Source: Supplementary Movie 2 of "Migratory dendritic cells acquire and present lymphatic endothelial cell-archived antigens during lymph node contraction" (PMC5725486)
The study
After vaccination, LECs in mouse lymph nodes can hold antigen for weeks. The authors ask which dendritic cells take up this antigen and present it to T cells, and how.

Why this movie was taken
It is one of several multi-photon movies made to look at contacts between dendritic cells and LECs. Proxtom mice (tdTomato under the Prox1 promoter; LECs red) were immunized with Alexa Fluor 488-labelled ovalbumin (antigen, green) plus poly(I:C) and anti-CD40 12 days before imaging. Bone marrow-derived dendritic cells from actin-CFP mice (cyan/blue) were injected into the footpad one day before. The popliteal node was removed and kept at 35.5–37 °C. Stacks of 39–42 planes, 3 µm apart, were taken every minute for about 30 min; colours were linearly unmixed. Single panel, a small part of the 509 µm field; the printed clock runs 00:00 to 30:42 (apparently min:s). Scale bar 7 µm. The file description is inconsistent about whether this example shows LECs with or without antigen.

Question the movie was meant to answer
How do dendritic cells behave near LECs, how long do contacts last, and does this depend on antigen?

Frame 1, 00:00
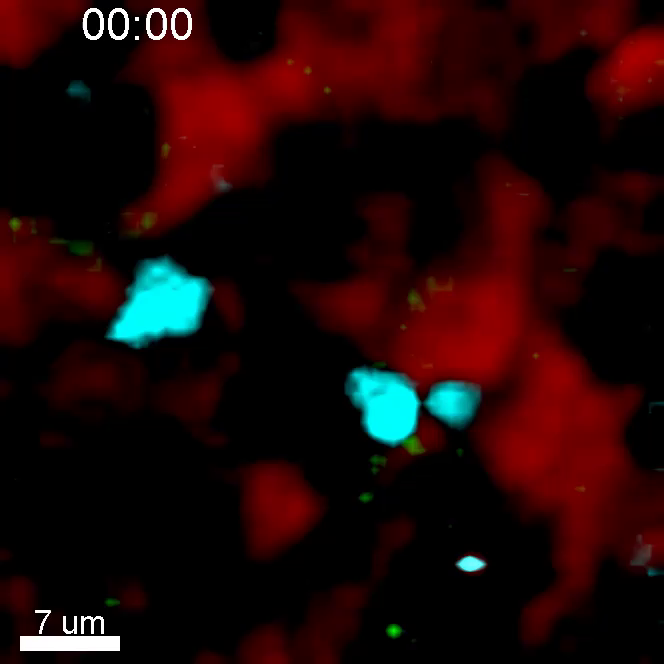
Lymphatic endothelial cells (LECs), reported here by Prox1-driven tdTomato, line the sinuses that carry lymph, and the cells arriving in it, through the popliteal node. After vaccination these LECs can keep antigen for weeks. Dendritic cells crawl in from the skin along the same lymphatic route, so they pass close to that store. They can load peptide onto MHC and prime T cells, and the experiment asks whether they linger on LECs and whether antigen changes this.

Twelve days after immunization, the LECs form a branching meshwork around unlabelled spaces, which are probably lumen or packed with unlabelled lymphocytes. Labelled ovalbumin persists only as sparse puncta. Several overlie LEC bodies, as expected for antigen held in vesicles or at the surface, while others lie in the unlabelled spaces.

The CFP dendritic cells, a day after footpad injection, have reached this network. One is angular and drawn to a point, a shape suggesting active crawling, and it lies in a gap between LEC profiles. A rounder one abuts an LEC, with antigen puncta at its edge and a smaller CFP body beside it, either a second cell or part of the same one. Closeness in one frame shows neither stable contact nor antigen transfer; only persistence over time can establish contact.

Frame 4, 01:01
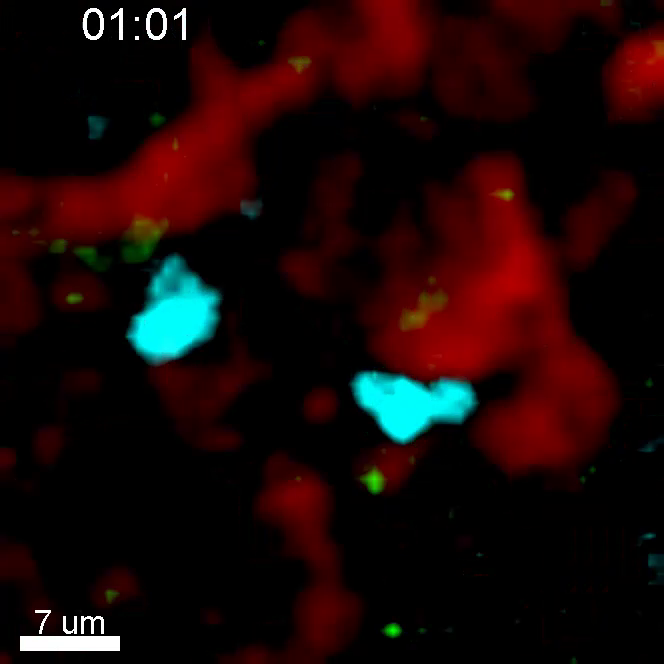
Both dendritic cells are remodelling within a minute while staying put, as expected if actin keeps pushing and retracting their edges without carrying the body away. The cell beside the large LEC now forms one continuous CFP profile with its smaller neighbour, spread along the LEC's lower border. This favours one cell with two lobes joined by a thin bridge that has thickened or come into view, although two touching cells are still possible. The antigen punctum that touched this cell's edge is no longer there, so that apposition did not last; nothing shows uptake.

The other dendritic cell has lost its pointed end and rounded up, shifting only 1–2 µm, and keeps a dimmer, narrow protrusion facing an LEC border with a larger antigen patch. A small gap remains, so this may be probing rather than contact.

The LEC outlines also changed widely, probably through a shift in tissue or depth rather than LEC movement, which could also explain the larger patch.

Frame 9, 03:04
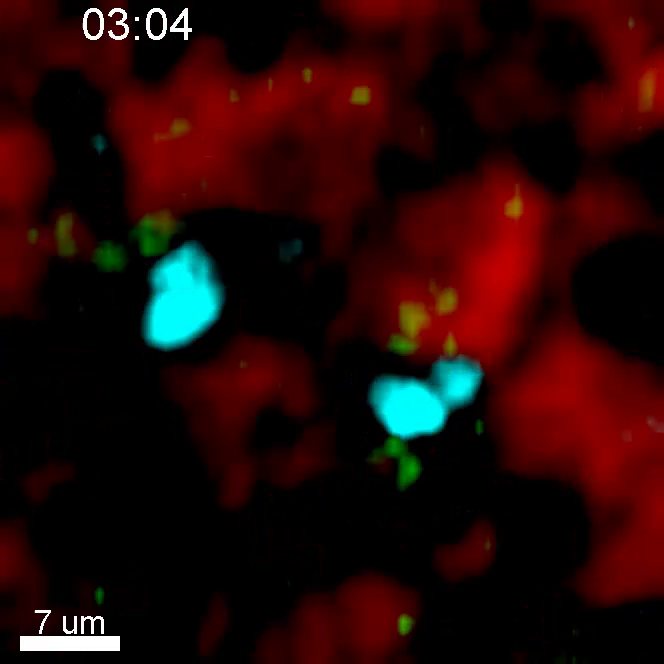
Both dendritic cells stay in place for another two minutes, reshaping locally rather than crawling away, which fits anchored probing. The dendritic cell near the antigen patch elongates toward it. Its dim protrusion widens and fills with CFP as the body follows by only about 1 µm, probably because cytoplasm flows into an actin-driven extension. The gap has closed from about 1.2 to 0.5 µm, so the cell now borders the patch, although clear LEC signal is nearly 2 µm away. The patch kept its place while tdTomato withdrew from most of it, which leaves open whether this LEC or another cell holds the antigen.

The other dendritic cell rounds up, and its smaller lobe lifts toward the large LEC across a narrowed neck. The lobe meets the LEC while the main body sits over 1 µm from it. This makes two touching cells more plausible than the last note allowed. Antigen puncta now lie at the LEC border near this lobe and against the opposite side of the main body. None clearly enters CFP, so neither uptake nor transfer is shown, and with 3 µm planes, apparent contact could still hide a small gap.

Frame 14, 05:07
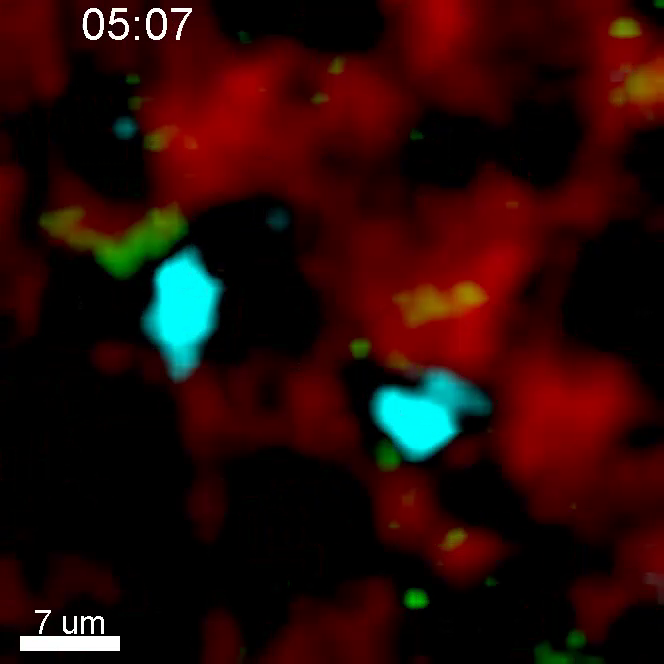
Both dendritic cells remain tethered near their LECs after five minutes, their edges remodelling while their bodies move only about 1 µm. The one beside the antigen patch first becomes compact and angular, then draws out into a spindle. One tip still points at the antigen-bearing LEC margin, while a new, dimmer protrusion reaches the LEC on the opposite side. It now nearly bridges the space, probably by actin-driven probing in two directions rather than committed crawling.

The other dendritic cell's smaller lobe flattens alongside the LEC, loses its narrow neck and spreads sideways as a dim sheet. This could be a thin veil from the same cell or a second cell at another depth, so cell number remains unresolved.

The LEC's internal antigen stays put, arguing against bulk movement toward the dendritic cell. Antigen puncta look fused into bands, but the LEC outlines shift too, so sampling depth may explain this. No antigen visibly enters CFP.

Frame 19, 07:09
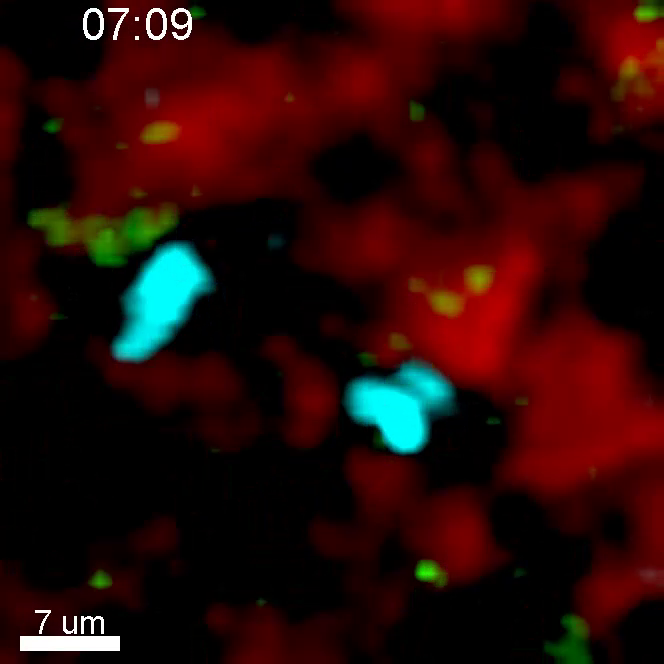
Both dendritic cells are still confined beside their LECs at seven minutes, though the trailing and leading parts of each keep being repositioned. The one by the antigen patch holds its blunt upper end at the LEC margin, now for about four minutes, while its opposite protrusion swings roughly 4 µm sideways and fills with CFP. Its body shifts only 1-2 µm, so it is probably adhering at one end and searching along the other LEC with the free end.

The other dendritic cell spreads into several blunt lobes and slides about 2 µm relative to the LEC's internal antigen. Its smaller lobe merges with the body, then partly separates and moves with it, again favouring one lobed cell, though an attached pair remains possible.

The LEC's antigen band resolves into separate puncta, so its vesicles probably had not fused. The punctum under the second dendritic cell dwindles to a dim trace at its edge. Uptake or a change in depth could explain this, since no antigen is seen inside CFP.

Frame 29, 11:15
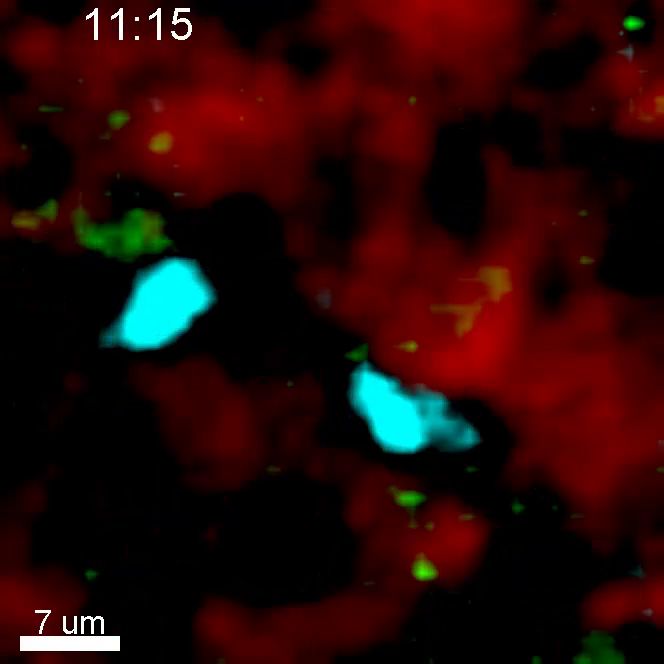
Both dendritic cells stay confined for another four minutes, retracting one protrusion while testing another, which suggests that adhesion holds the body while actin turns over at the edges. The cell by the antigen patch first pushes a short point into the unlabelled space, then withdraws both it and most of its long opposite protrusion. It ends compact with a dim stub, its body hardly moved and its upper end still bordering the patch after about eight minutes.

The other cell's smaller lobe nearly pinches off at 08:11, when a dark line about 0.4 µm wide parts it from the body and only the lobe meets the LEC. They then look joined again, and the lobe swings some 3 µm along the LEC border and thins into a ragged, dim sheet. A veil from one cell or a second cell beneath it would both fit. Its opposite end sharpens toward a persistent antigen punctum at the LEC edge.

The trace under this cell briefly strengthened before vanishing, weakening the uptake explanation. The large patch now has almost no tdTomato over it, and clear LEC signal lies over 4 µm from the cell beside it, so this cell is bordering antigen rather than visible LEC; another unlabelled cell could hold the patch.

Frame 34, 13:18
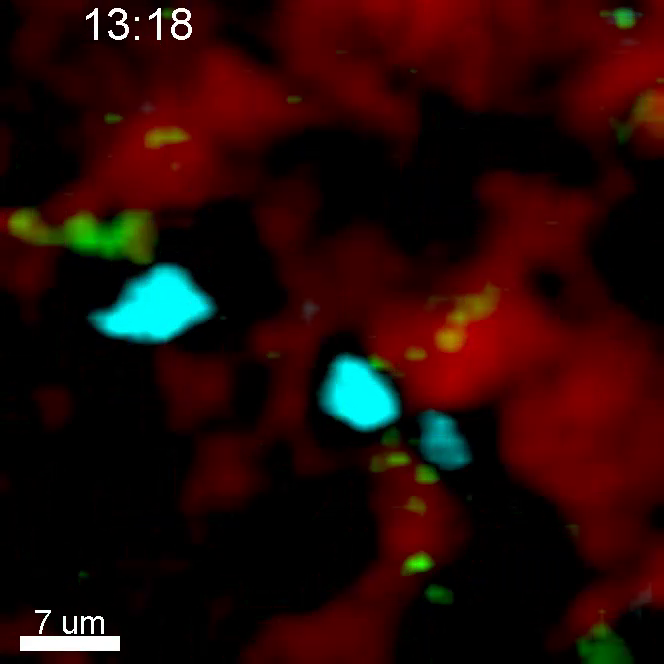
The second dendritic cell pulls its main body out of the corner it shared with its smaller lobe, moving about 2-3 µm relative to the large LEC's internal antigen as its tapered shape rounds up. The lobe stays by the LEC. A CFP bridge still joins the two after one minute, but a gap of about 2 µm separates them by the next, and a gap of about 0.6 µm now also parts the body from the LEC. With the near split at 08:11, this makes two cells the likelier reading, although a retained protrusion on an unresolved tether would look similar. The antigen punctum at the LEC edge stays against the body as the cell shifts past it, so this apposition outlasts the shape change without visible uptake.

The other dendritic cell refills its dim stub into a broad point, probably by renewed actin-driven protrusion. A finger of the antigen patch briefly touches its border, then disappears, while the cell still borders the patch after ten minutes. TdTomato overlaps the patch's ends again, modestly reviving LEC ownership.

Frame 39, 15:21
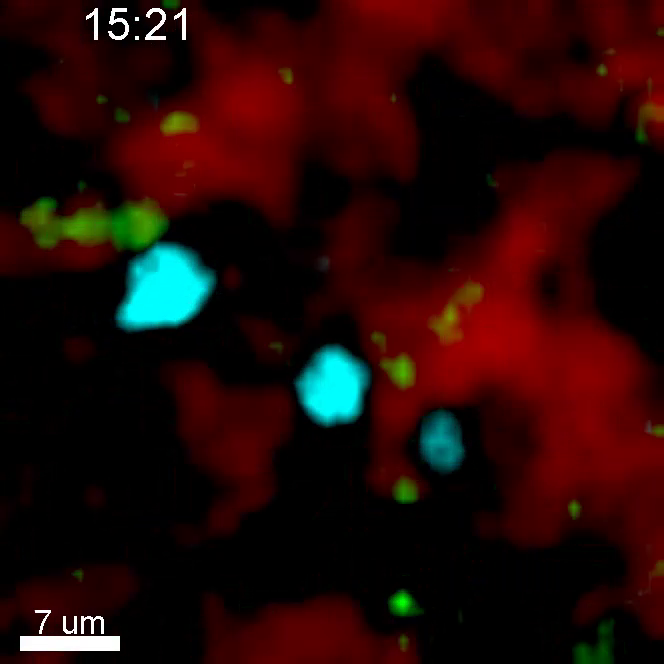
The second dendritic cell loses the antigen it had bordered, while the first closes on the antigen patch, so each cell's apposition is changing independently. The second cell first keeps a blunt lobe pointed at the LEC-edge antigen, then retracts it and rounds up, ending about 1 µm farther from the LEC's internal antigen. About 1.2 µm now separates it from the nearest punctum, ending that visible apposition without detectable uptake. The cell remains just under 1 µm from the LEC border, too close at this resolution to call it detached. Its former small lobe stays behind as a compact oval, now nearly 5 µm away with tdTomato between them. Two cells are therefore the better reading, although an unresolved tether cannot be excluded.

The first cell withdraws its broad point and gathers into a compact body whose upper edge now meets the patch. About half of its 1.4 µm shift is shared by nearby antigen landmarks, so a small advance and local reshaping probably closed the gap together. CFP dims in a small area beside the patch, perhaps where the cell is thin, but no antigen appears inside.

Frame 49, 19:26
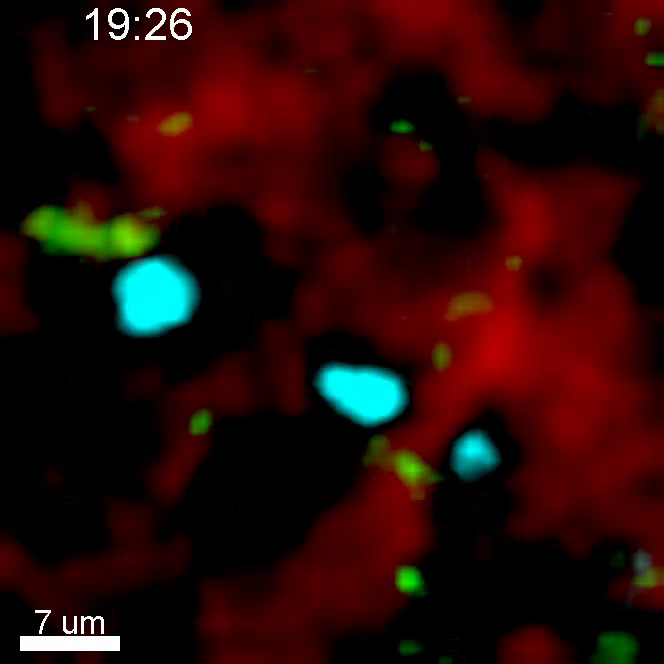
The second dendritic cell re-extends toward the large LEC, so its rounding up was a pause in probing rather than departure. It draws out within two minutes, and its tip comes within about 0.8 µm of a border antigen punctum lying between it and the small CFP cell. Its body has advanced about 2 µm toward the LEC's bright centre, but the tip still stops nearly 1 µm short of the LEC's edge, with antigen about 1 µm below it, so neither contact is shown. If this is one punctum, it moved roughly 7 µm down the border in four minutes, far more than the LEC's internal antigen. It could be riding in a vesicle or on another cell, though punctum identity and depth are uncertain. It stays outside CFP, so no uptake is visible.

The small cell brightens as it compacts, probably thickening or entering the sampled plane, then moves away without a CFP bridge, strengthening the two-cell reading.

The first cell rounds up yet still borders the large patch after sixteen minutes, perhaps held there by adhesion without needing long protrusions.

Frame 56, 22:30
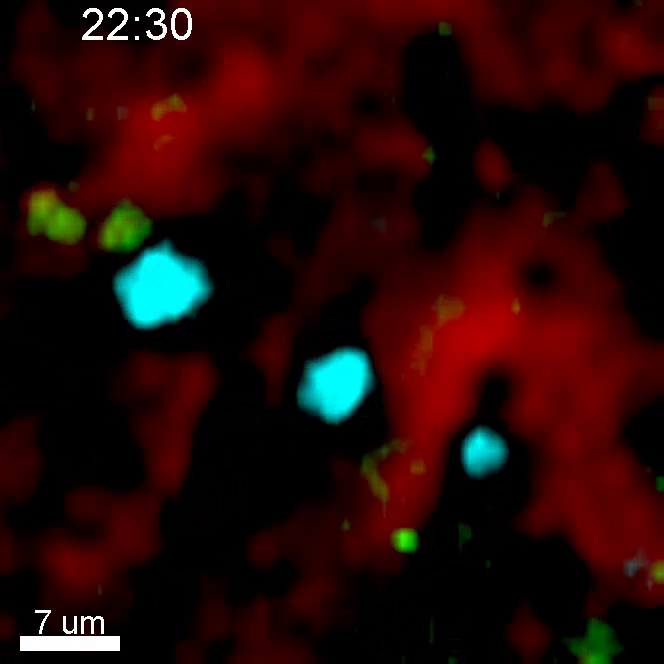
The two larger dendritic cells diverge here: one sends out new points beside the antigen patch, while the other draws its tip back from the large LEC. The first was nearly round, then turns angular and keeps a short point facing the patch, probably renewed actin protrusion. It has bordered the patch for about nineteen minutes. The patch separates into two lobed clumps, so it is probably clustered antigen-bearing compartments, though sampling depth could contribute. Nothing visibly enters CFP.

The second cell comes nearest the LEC at 20:28, within about 0.4 µm, then rounds up and the gap returns to about 0.8 µm. This is one brief touch at most. Its body shifts about 2 µm, but nearby LEC antigen shifts the same way, suggesting that tip retraction and tissue movement contribute more than crawling. The small CFP cell stays compact as a continuous LEC strip comes between them, further supporting two cells.

Border antigen appears as a changing chain of puncta, so the 7 µm movement I suggested may have been different puncta coming into view.

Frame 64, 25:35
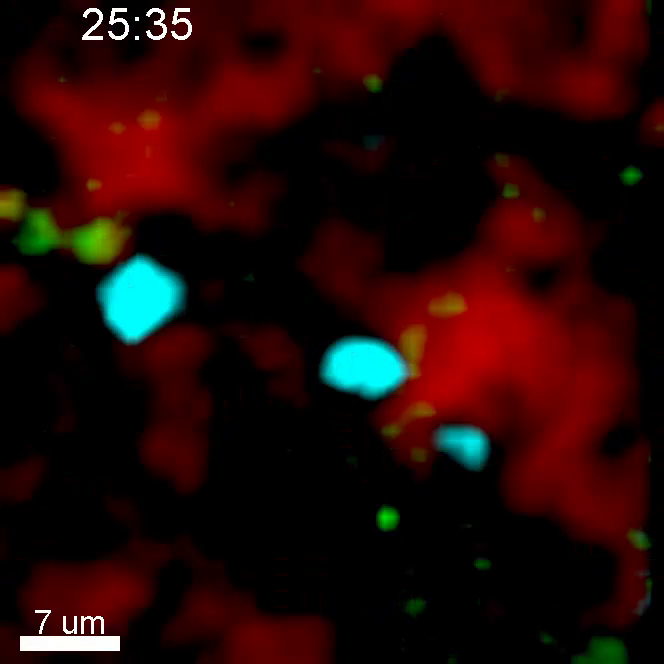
The second dendritic cell closes on the large LEC at its antigen-bearing margin, after about ten minutes in which a gap of up to 1 µm lay between them. It stretches toward the LEC in the first minute, probably by actin protrusion, becomes briefly bilobed, then contracts into a smooth oval as its rear follows, having advanced about 2 µm. The LEC's antigen landmarks shift less than 1 µm, so this is mainly cell movement. Its leading edge now abuts the LEC and an antigen strand, and has bordered the strand for at least a minute. The strand I called internal now lies at the LEC edge, so its depth within the LEC was less certain than I implied. An antigen clump below the cell at 23:32 loses about half its brightness and area within a minute, without visible uptake.

The small CFP cell flattens into a wedge against the LEC, still separated from the second cell.

The first cell and antigen patch shift together by about 2 µm, leaving at most a narrow gap after twenty-two minutes. Shared tissue movement could explain this, so adhesion remains unproven.

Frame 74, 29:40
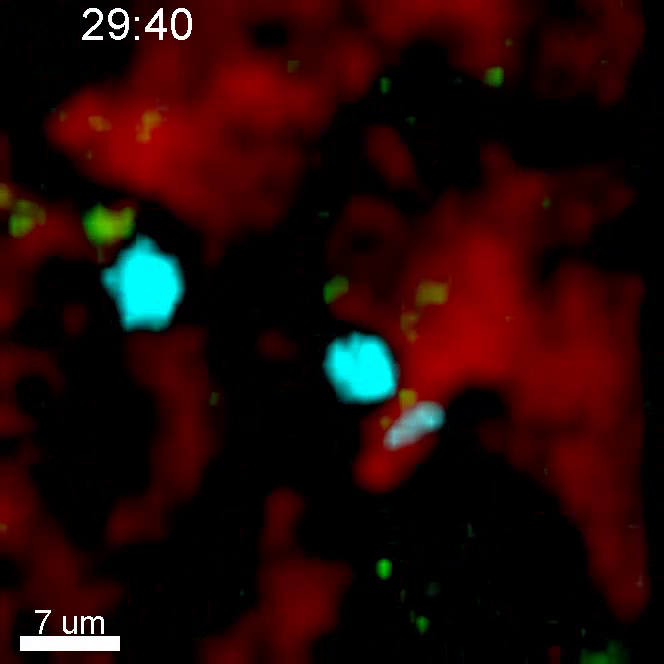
The small CFP cell becomes the most mobile of the three, crawling along the LEC border toward the second dendritic cell while the larger two stay confined. It covers about 3.7 µm in four minutes, roughly 2.5 µm relative to the LEC antigen. It flattens into a pale strip where CFP overlaps tdTomato across most of its profile, so it probably spreads over or under the LEC. Moving while its neighbour stays put further supports two cells.

The second dendritic cell loses the antigen strand it abutted, stretches to within about 0.2 µm of a lower LEC-edge punctum, then rounds up with the punctum still less than half a micrometre away. Its edge stays against the LEC throughout these four minutes, so it changes antigen site while keeping one continuous apposition. That punctum now lies between both CFP cells, with no visible uptake.

An antigen finger briefly reaches the first dendritic cell, which becomes many-pointed and aims one tip at the patch after about 26 minutes alongside it. This new extension suggests continued probing, beyond shared tissue drift, though close apposition still does not prove adhesion.

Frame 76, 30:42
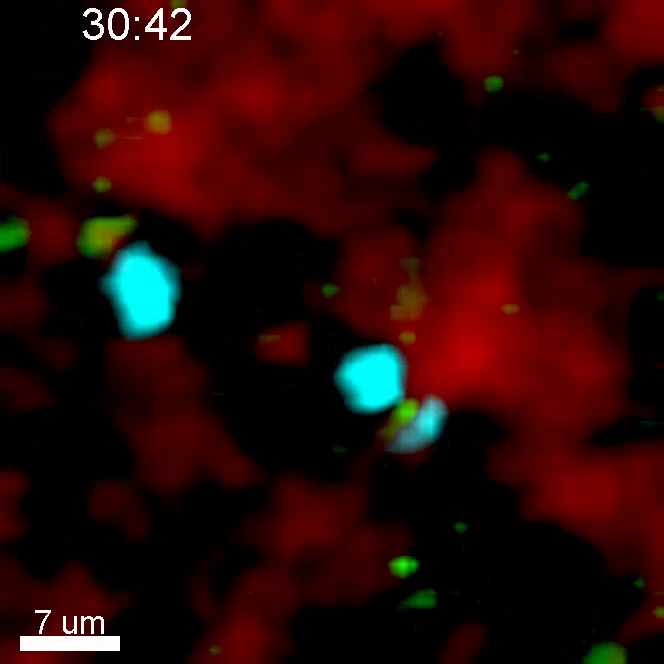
The small CFP dendritic cell stops crawling and curves into a crescent around LEC-border antigen, which now lies between it and the second dendritic cell. The crescent could be an early engulfing cup or just a thin cell moulded around its neighbours. The antigen looks brighter and longer, but only a sliver overlaps the edge of CFP, so uptake is still not shown. The tdTomato strip beneath has almost vanished within a minute, probably through a depth shift, which makes both the antigen's LEC ownership and my earlier reading of that cell spreading on the LEC less secure.

The second dendritic cell advances about 1 µm and meets this antigen while its edge stays against the LEC, as it has for about five minutes. The first loses most of its points and elongates, yet still borders the antigen patch after about 27 minutes.

Over half an hour, the two larger cells stay confined, one beside a single antigen site and the other near one LEC border, with a gap of up to about 1 µm in the middle ten minutes and its longest steady apposition at the end. Without a matched antigen-free example, this movie cannot show that antigen holds them there.

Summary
Lymphatic endothelial cells (LECs) form a meshwork in the node, and ovalbumin persists near it as puncta and clumps twelve days after immunization. CFP dendritic cells that have arrived from the skin stay confined here, their edges probing, probably by actin turnover, while the two larger bodies end about 1.6 and 2.6 µm from where they began and move about 0.6-0.8 µm per minute. One borders a large antigen patch, within about 1 µm, from about 03:04 to the end, swinging a long protrusion (05:07-07:09), compacting (15:21) and sending out new points (22:30, 29:40). The other stays near one large LEC: a gap of about 0.3-1 µm opens from 13:18 to 22:30, then closes, and the cell abuts the LEC from 25:35 to the end. A smaller CFP body lies beside it at 00:00, looks joined from 01:01, nearly splits off at 08:11, separates at 13:18, and is probably a second cell. It meets the LEC for the first twelve minutes, moves along its border by 29:40, then curves around antigen at 30:42. No antigen clearly enters a CFP cell, but saturated CFP and unmixing could hide it; in Supplementary Movie 3, antigen puncta are visible over CFP bodies.

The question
The movie answers this partly. Dendritic cells here stay local and keep reshaping, rather than crawling past. One borders an antigen patch for about 27 minutes, still in place when the movie ends, but clear LEC signal is 2-4.5 µm from it at 08:11-12:16, so this is apposition to antigen more than to a visible LEC. Its neighbour's main body has its longest steady LEC apposition, at least five minutes, in the last part (25:35-30:42), also unfinished. Gaps below 1 µm, three-micrometre planes and shifting LEC outlines prevent counting separate contacts, and tissue drift could mimic attachment. Antigen is plainly present, so this example fits the antigen-bearing title. In the nearly antigen-free Supplementary Movie 1, one dendritic cell borders LECs for about seven minutes, then is mostly 1-5 µm away, moves about 1.6 µm per minute and ends nearly 7 µm from its start. That agrees in direction with antigen favouring longer stays, but one chosen field each, with different tdTomato display, cannot establish it. Other work reports that antigen passes from LECs to migratory dendritic cells by direct exchange or LEC death (PMC8116055); neither is seen here.

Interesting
The small CFP body curves around antigen beside the other dendritic cell at 30:42. This could be an engulfing cup or passive moulding; confidence is low because the movie ends there. Faster, finer stacks with a pH-sensitive antigen label and actin reporter would test this.

All three CFP bodies are small for bone marrow-derived dendritic cells: about 5-9 µm long for the larger two and about 3-4 µm for the smallest. A dendritic cell about 8 by 5.5 µm in Supplementary Movie 1 suggests this is common to these displays. They may be sectioned cells with thin, undetected veils, or the smallest may be a fragment. The size is fairly clear, its cause is not. A membrane dye, nuclear label and viability marker would separate these.

Some bright antigen lies in unlabelled space or with little tdTomato around it, such as the compact puncta below the second cell at 00:00, 05:07 and 30:42. Macrophages or host dendritic cells may hold it, or LECs with weak reporter. Confidence is moderate for location and low for identity. Staining for CD169, CD11c and LYVE-1 would identify the holders.

